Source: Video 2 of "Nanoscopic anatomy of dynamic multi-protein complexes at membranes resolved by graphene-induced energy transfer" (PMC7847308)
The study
The authors rebuild yeast vacuole tethering machinery from purified proteins on artificial supported lipid layers, and use fluorescence methods to study how the proteins are arranged and move at the membrane. There are no cells in the field.

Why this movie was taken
It is a photobleaching (FRAP) test. Prenylated, GTP-loaded Ypt7 (a yeast Rab7-like GTPase) fused to mNeonGreen is anchored in a lipid bilayer on glass, and the unlabelled HOPS tethering complex (a Ypt7 effector) has been added. A companion movie shows Ypt7 without HOPS. The single greyscale channel is mNeonGreen fluorescence, so brightness reports Ypt7; HOPS itself is not visible. Confocal laser-scanning images of the membrane plane, excited at 488 nm. According to the methods, a circular region of 7.5 µm radius is bleached with a 405 nm laser for 8.2 s, then followed for about 72 s at 1.8 s intervals. The printed clock runs from 0 to 80.556 s. Scale bar 10 µm.

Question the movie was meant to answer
How is mNeon-Ypt7 distributed in the bilayer when HOPS is present, and does fluorescence return to the bleached area, and if so how much and how fast?

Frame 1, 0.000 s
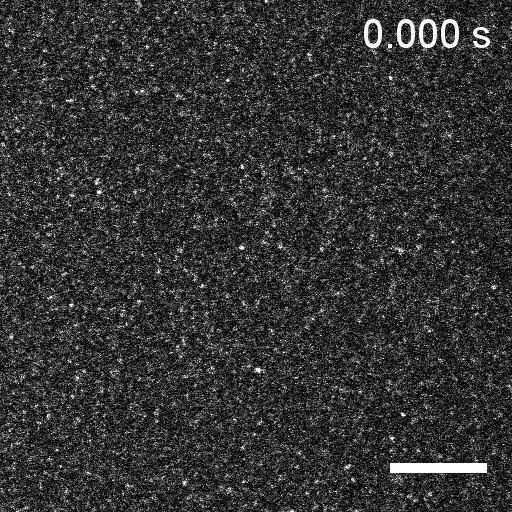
Ypt7 is held in this bilayer by its prenyl anchor, with its GTP-loaded domain facing the solution, where effectors can bind. On the yeast vacuole, the six-subunit HOPS complex recognises Ypt7-GTP mainly through Vps39 and Vps41, which lets it bridge two membranes before SNARE-driven fusion. Here there is only one planar membrane, so HOPS can dock on Ypt7 but has no opposing vacuole to tether; one complex might still link two Ypt7 molecules in the same plane.

Before bleaching, mNeon-Ypt7 is spread across the whole field as a dim sheet, with scattered brighter puncta and no large empty patches or domains. Much of the finest grain is probably photon noise, but the spots spanning several pixels probably mark local concentrations of Ypt7. HOPS-linked clusters would explain them, as would protein aggregates or stuck vesicles; this frame alone cannot separate these, nor show whether the puncta move.

Bleaching will destroy mNeonGreen in a disc without removing Ypt7. Return of signal would then require unbleached Ypt7 to arrive, chiefly by lateral diffusion. At about 1 µm²/s, typical of a freely diffusing lipid-anchored protein, a disc this size should half-recover in roughly 12 s; crosslinking or immobile clusters would slow or limit that.

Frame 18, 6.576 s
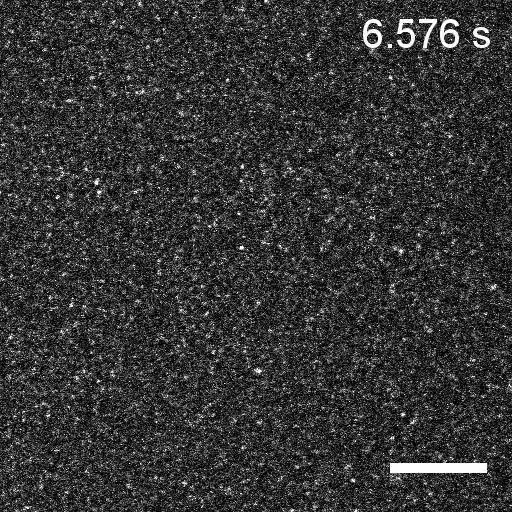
Ypt7 concentrations, faint as well as bright, are holding still. The brightest puncta, including a close pair and a large isolated spot, keep their places to within a fraction of a micrometre for 6.6 s, and so do many fainter spots in the sheet between them. Only the very finest speckle reshuffles from scan to scan, as photon noise would. A Ypt7 molecule diffusing freely at 1 µm²/s would typically wander about 5 µm in that time, so these assemblies are effectively pinned. That argues against small, freely drifting Ypt7-HOPS complexes, but HOPS-crosslinked clusters, protein aggregates and vesicles stuck to the glass or bilayer all still fit.

The sheet stays about as bright, with no bleached disc yet, so the imaging light alone is costing little mNeonGreen. Its steady mean says nothing about mobility, because molecules can trade places without changing it. Even the fixed spots could be exchanging Ypt7 with their surroundings, which only bleaching can reveal.

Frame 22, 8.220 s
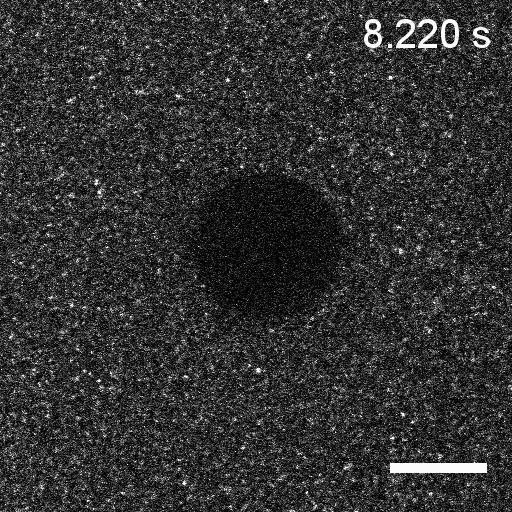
The 405 nm light has now destroyed most of the mNeonGreen in a disc about 15 µm across, as programmed. Ypt7 presumably remains there, still prenyl-anchored and perhaps HOPS-bound, but no longer seen. The bright punctum inside the disc has vanished too, so its light came from bleachable mNeon-Ypt7, while one just beyond the rim and the close pair farther out persist in place. The faint residue inside could be detector background, incompletely bleached Ypt7 or early arrivals; it is a little stronger near the rim than at the centre, as early arrivals would make it, though uneven bleaching could do the same.

The rim is distinct, rising over about 1.5 µm. Beyond it lies only a faint halo, about 12% dimmer just outside and gone by roughly 13 µm from the centre. Stray bleaching light or a few mobile molecules could make it. If the exposure really lasted 8.2 s, Ypt7 diffusing freely at 1 µm²/s should have blurred the rim over several micrometres, so most of it probably moves more slowly. But the clock advances only 1.6 s, so the actual bleaching time is uncertain. Refilling over the next tens of seconds is the real test.

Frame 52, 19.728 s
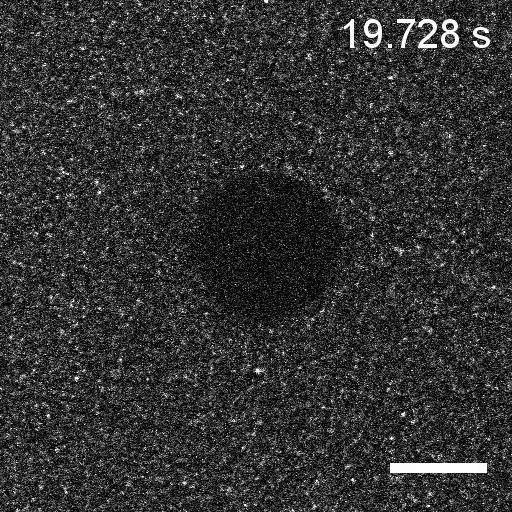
Ypt7 is separating into a minority that moves and a majority that does not. In the 11.5 s since bleaching, the disc has regained a little under a fifth of its lost signal, fastest in the first few seconds. It is still clearly dark, though, at about the time when freely diffusing Ypt7 at 1 µm²/s should have half-refilled it. Its rim has neither moved nor softened, which puts most of this Ypt7 well below 0.1 µm²/s. HOPS crosslinking Ypt7 into a slow network would explain this, but adhesion to the glass or a poorly fluid bilayer would too.

The disc interior brightens throughout, with no sharp front, but the centre gains more than the edge, so the slight slope seen at the first scan is flattening. That fits a fast-moving Ypt7 fraction entering sideways while the rest stays put. Binding from solution, or mNeonGreen returning from a reversible dark state, could add to it; such photoswitching is a known way for fluorescent proteins to exaggerate the mobile fraction in FRAP (PMC4169462). No bright punctum has re-formed inside, while the isolated one outside stays fixed.

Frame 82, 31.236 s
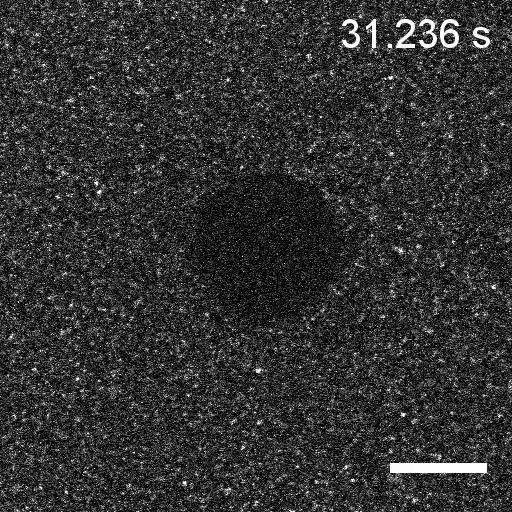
A minority of Ypt7 is still arriving while most stays locked in place. The disc keeps brightening, more slowly than before: 23 s after bleaching it has regained about a quarter of the lost signal, against a little under a fifth at 19.7 s. Free diffusion of all the Ypt7 at 1 µm²/s would have restored about 60% by now. The disc is still dark, about 15 µm across, and its rim has not softened further. The longer wait tightens the limit to no more than several hundredths of a µm²/s for most molecules, though very slow movement and true immobility still look alike.

The slowing return weakens steady replacement by Ypt7 binding from solution, which should continue at a more even pace. It fits better with a limited fast fraction that is nearly used up, or with reversible mNeonGreen dark states. The surrounding sheet is dimming slightly, by a few percent since bleaching, probably through imaging bleaching, which hides a little of the recovery.

The close pair and the isolated punctum outside keep their positions, and no comparable punctum appears inside. A HOPS-crosslinked Ypt7 network remains plausible, but immobility alone does not identify HOPS as the cause.

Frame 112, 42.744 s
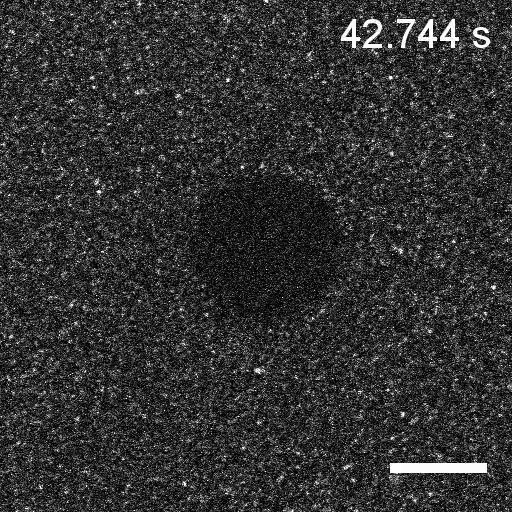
The mobile Ypt7 has now largely finished arriving, and the rest stays put. By 34.5 s after bleaching the disc has levelled off at about a quarter of its lost signal, hardly above its level at 31 s, when free diffusion of all the Ypt7 at 1 µm²/s would have restored roughly 70%. The rim still gives way to the fluorescent sheet over only about 1–2 µm. By now even 0.05 µm²/s should have blurred it over more than 4 µm, so most Ypt7 probably moves at about 0.01 µm²/s or less, or not at all.

Many Ypt7 puncta outside hold their places, including the close pair, the isolated one, spots beside the rim and numerous fainter ones. Inside the disc, on average, the fainter spots are reappearing at their old sites with about a tenth of their former brightness, although the brightest has not. Mobile Ypt7 may be docking onto the same fixed assemblies, or some of their own mNeonGreen may be leaving a dark state. HOPS-crosslinked Ypt7 would fit such fixed sites, as would material adsorbed to the glass. The sheet dims slightly, probably from imaging bleaching, but this cannot explain a rim that stays sharp.

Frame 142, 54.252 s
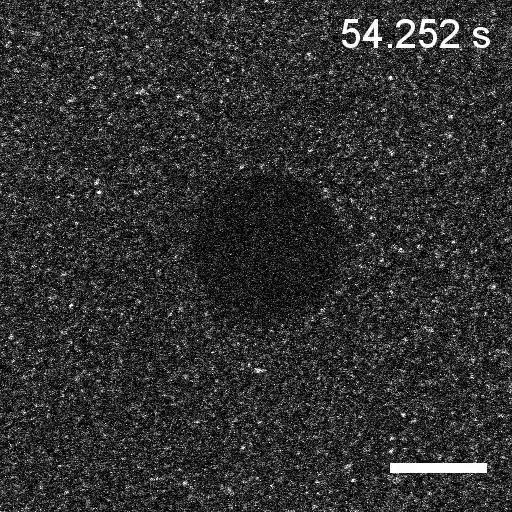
Most Ypt7 stays locked in place: 46 s after bleaching, when free diffusion of all of it at 1 µm²/s would have restored about three quarters of the lost signal, the disc remains on its plateau of about a quarter and its rim is still roughly 1–2 µm wide. That continues to support about 0.01 µm²/s or less for most molecules. The sheet outside has dimmed slightly further, probably from imaging bleaching, so any small loss of contrast should not be read as recovery; equally, a disc that holds its brightness while the sheet fades could hide a slow gain of a few percent.

The close pair and the isolated punctum keep their positions. Fainter spots fade and reappear at the same sites, which fits photon noise on fixed Ypt7 rather than assembly and disassembly. Puncta do not visibly merge or grow, so the clusters are not coarsening as mobile condensates might. A static HOPS-linked Ypt7 network is still plausible, as is sticking to the support. Because HOPS is unlabelled, it could still be binding and leaving unseen.

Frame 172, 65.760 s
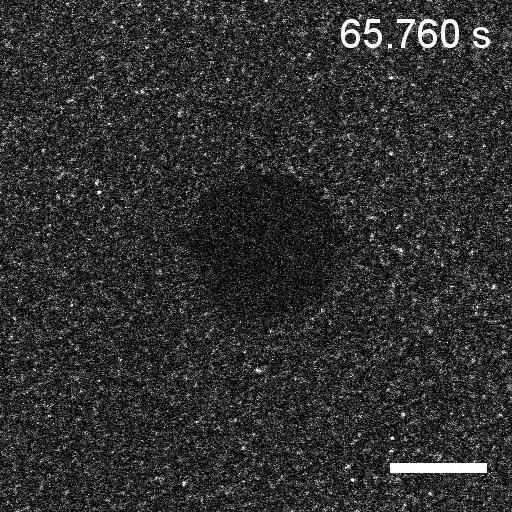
The split in Ypt7 persists 57.5 s after bleaching: the disc stays at about a quarter of its lost signal, when free diffusion of all the Ypt7 at 1 µm²/s would have restored about 80%. The rim is as narrow as before within the noise, although the sheet beside it is dimmer and grainier. The limit stays near 0.01 µm²/s or below for most molecules.

The long wait also bears on binding. If Ypt7 were often released from a fixed network into a fluid bilayer, freed molecules would roam and keep filling the disc fairly evenly. The plateau suggests instead that most Ypt7 stays held for about a minute or more, or is recaptured before travelling far. The old spot sites inside still carry only about an eighth of their former brightness, so any exchange at them is slow or limited. HOPS could still turn over if other contacts keep Ypt7 in place. The close pair and the isolated punctum remain fixed, which fits either a HOPS-linked network or adhesion to the support.

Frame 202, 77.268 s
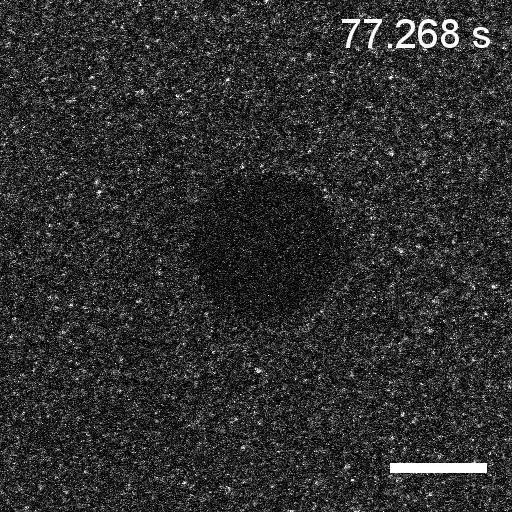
Most Ypt7 remains locked in place 69 s after bleaching, when free diffusion of all of it at 1 µm²/s would have restored about 83% of the lost signal. The disc interior gains nothing more and now fades very slightly, as the sheet has been doing, probably from imaging bleaching. The rim is still distinct. At 0.01 µm²/s the edge should by now span about 3 µm, and it spans less than half of that, so most molecules are slower than that, or immobile.

The close pair and the isolated punctum keep their places while fainter spots flicker at fixed sites, so I see no clusters drifting, merging or being replaced.

The simplest reading is two populations: a quarter to a third of Ypt7 that moves, and a large immobile fraction held for over a minute. HOPS crosslinking neighbouring Ypt7 could cause the latter; on a vacuole, a similar network might help keep Ypt7 at a docking site. Adhesion to the support is not visible here either way, but it would have to appear only when HOPS is present, because the companion bilayer without HOPS refills its disc readily.

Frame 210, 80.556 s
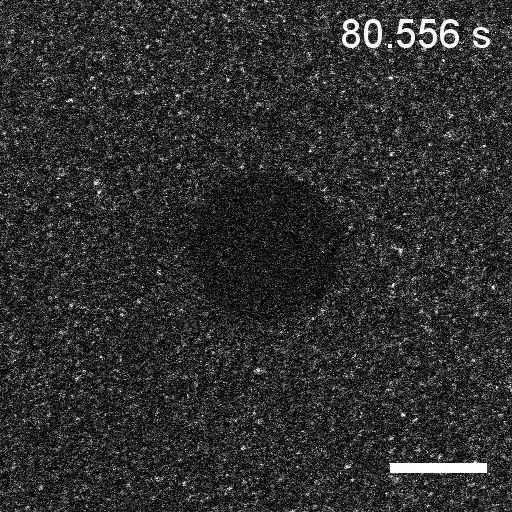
Ypt7 ends the movie in two states, a minority that exchanged and a majority held in place. By 72 s after the bleach, free diffusion of all of it at 1 µm²/s would have restored about 84% of the lost signal. The disc has regained only about a quarter, or a third allowing for imaging bleaching, and is still dark and full-sized. The close pair, the isolated punctum and a spot just outside the rim keep their positions, while smaller specks flicker.

The HOPS-free companion behaves very differently: its rim is blurred from the first scan after bleaching, and the disc regains roughly four fifths of its lost signal with a half-time near 6 s. A generally poorly fluid bilayer, adhesion of Ypt7 itself, or crosslinking by the 405 nm light alone would have shown there too. A worse bilayer in this one sample, or HOPS sticking to the glass and dragging Ypt7 with it, remains possible.

The movie's answer is that mNeon-Ypt7 with HOPS is spread widely but unevenly and mostly does not exchange over about a minute. HOPS is the probable cause. Single HOPS-Ypt7 contacts are intrinsically weak (PMC9592082), so lasting immobility would need many contacts at once, as in a crosslinked network.

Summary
Ypt7-GTP is held in the bilayer by its prenyl anchor, and its GTP-loaded domain can bind HOPS. With no second membrane to tether, HOPS may instead link neighbouring Ypt7 molecules within the plane. Before bleaching (0–6.6 s), Ypt7 forms a continuous, grainy sheet in which bright puncta and many fainter spots stay in place. By 8.2 s the 405 nm light has destroyed most mNeonGreen fluorescence in a disc about 15 µm across, including one bright punctum. The disc then regains a little under a fifth of its lost signal by 19.7 s and about a quarter by 31–43 s, and levels off. Its rim does not move or widen, while free diffusion of all the Ypt7 at 1 µm²/s should have restored about 84%. Puncta outside, including the close pair and the isolated one, keep their positions as the sheet dims by about a tenth, probably from imaging. A minority of Ypt7 is therefore mobile and most is immobile. Because the HOPS-free companion refills readily, HOPS probably causes the immobility.

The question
With HOPS present, mNeon-Ypt7 covers the whole field as a sheet of fixed fine spots and scattered brighter puncta (0.000 and 6.576 s). Fluorescence returns only partly: about 18% of the lost signal by 19.728 s, 24% by 31.236 s and 26% by 42.744 s, then a plateau to 80.556 s. Correcting for the dimming sheet raises the plateau to roughly a third. The part that returns does so with a half-time of about 7–8 s, a rate corresponding to 1–2 µm²/s if it is lateral diffusion. The rest is slower than about 0.01 µm²/s, since its rim stays under 2 µm wide. In the HOPS-free companion, about 84% returns after the same correction, with a half-time near 6 s. HOPS thus seems to change how many Ypt7 molecules move far more than how fast the mobile ones move. This rests on one movie of each kind.

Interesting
1. The early gain is strongest at the centre, flattening a slight slope down from the rim, and has nearly the half-time of HOPS-free Ypt7. That favours free Ypt7 diffusing in among a fixed majority. I am confident of the gain, and moderately sure of the cause, because binding from solution or mNeonGreen leaving a dark state could contribute. Bleaching discs of several sizes would help: diffusive recovery slows with radius, while the other two should not.

2. The bleached spots inside slowly reappear at their old sites, to only about a tenth of their former brightness and later than the diffuse gain; the brightest does not return. Mobile Ypt7 docking onto fixed HOPS-Ypt7 assemblies would explain the delay, but slow dark-state recovery of the original molecules also fits. I am fairly confident of the pattern, not of the cause. Repeating the bleach on fixed, immobilised mNeonGreen would show the dark-state part.

3. Fine fixed spots fill the sheet with HOPS, whereas the HOPS-free sheet is smooth apart from some large bright bodies that are also fixed. The fine spots may therefore be HOPS-Ypt7 assemblies, while fixed bright puncta alone need not involve HOPS. I am confident of the difference between the two movies, less so that it is a field-wide network. Labelled HOPS, a titration of HOPS, Ypt7-GDP and lipid FRAP in the same sample would separate crosslinking from a bilayer that is locally less fluid.

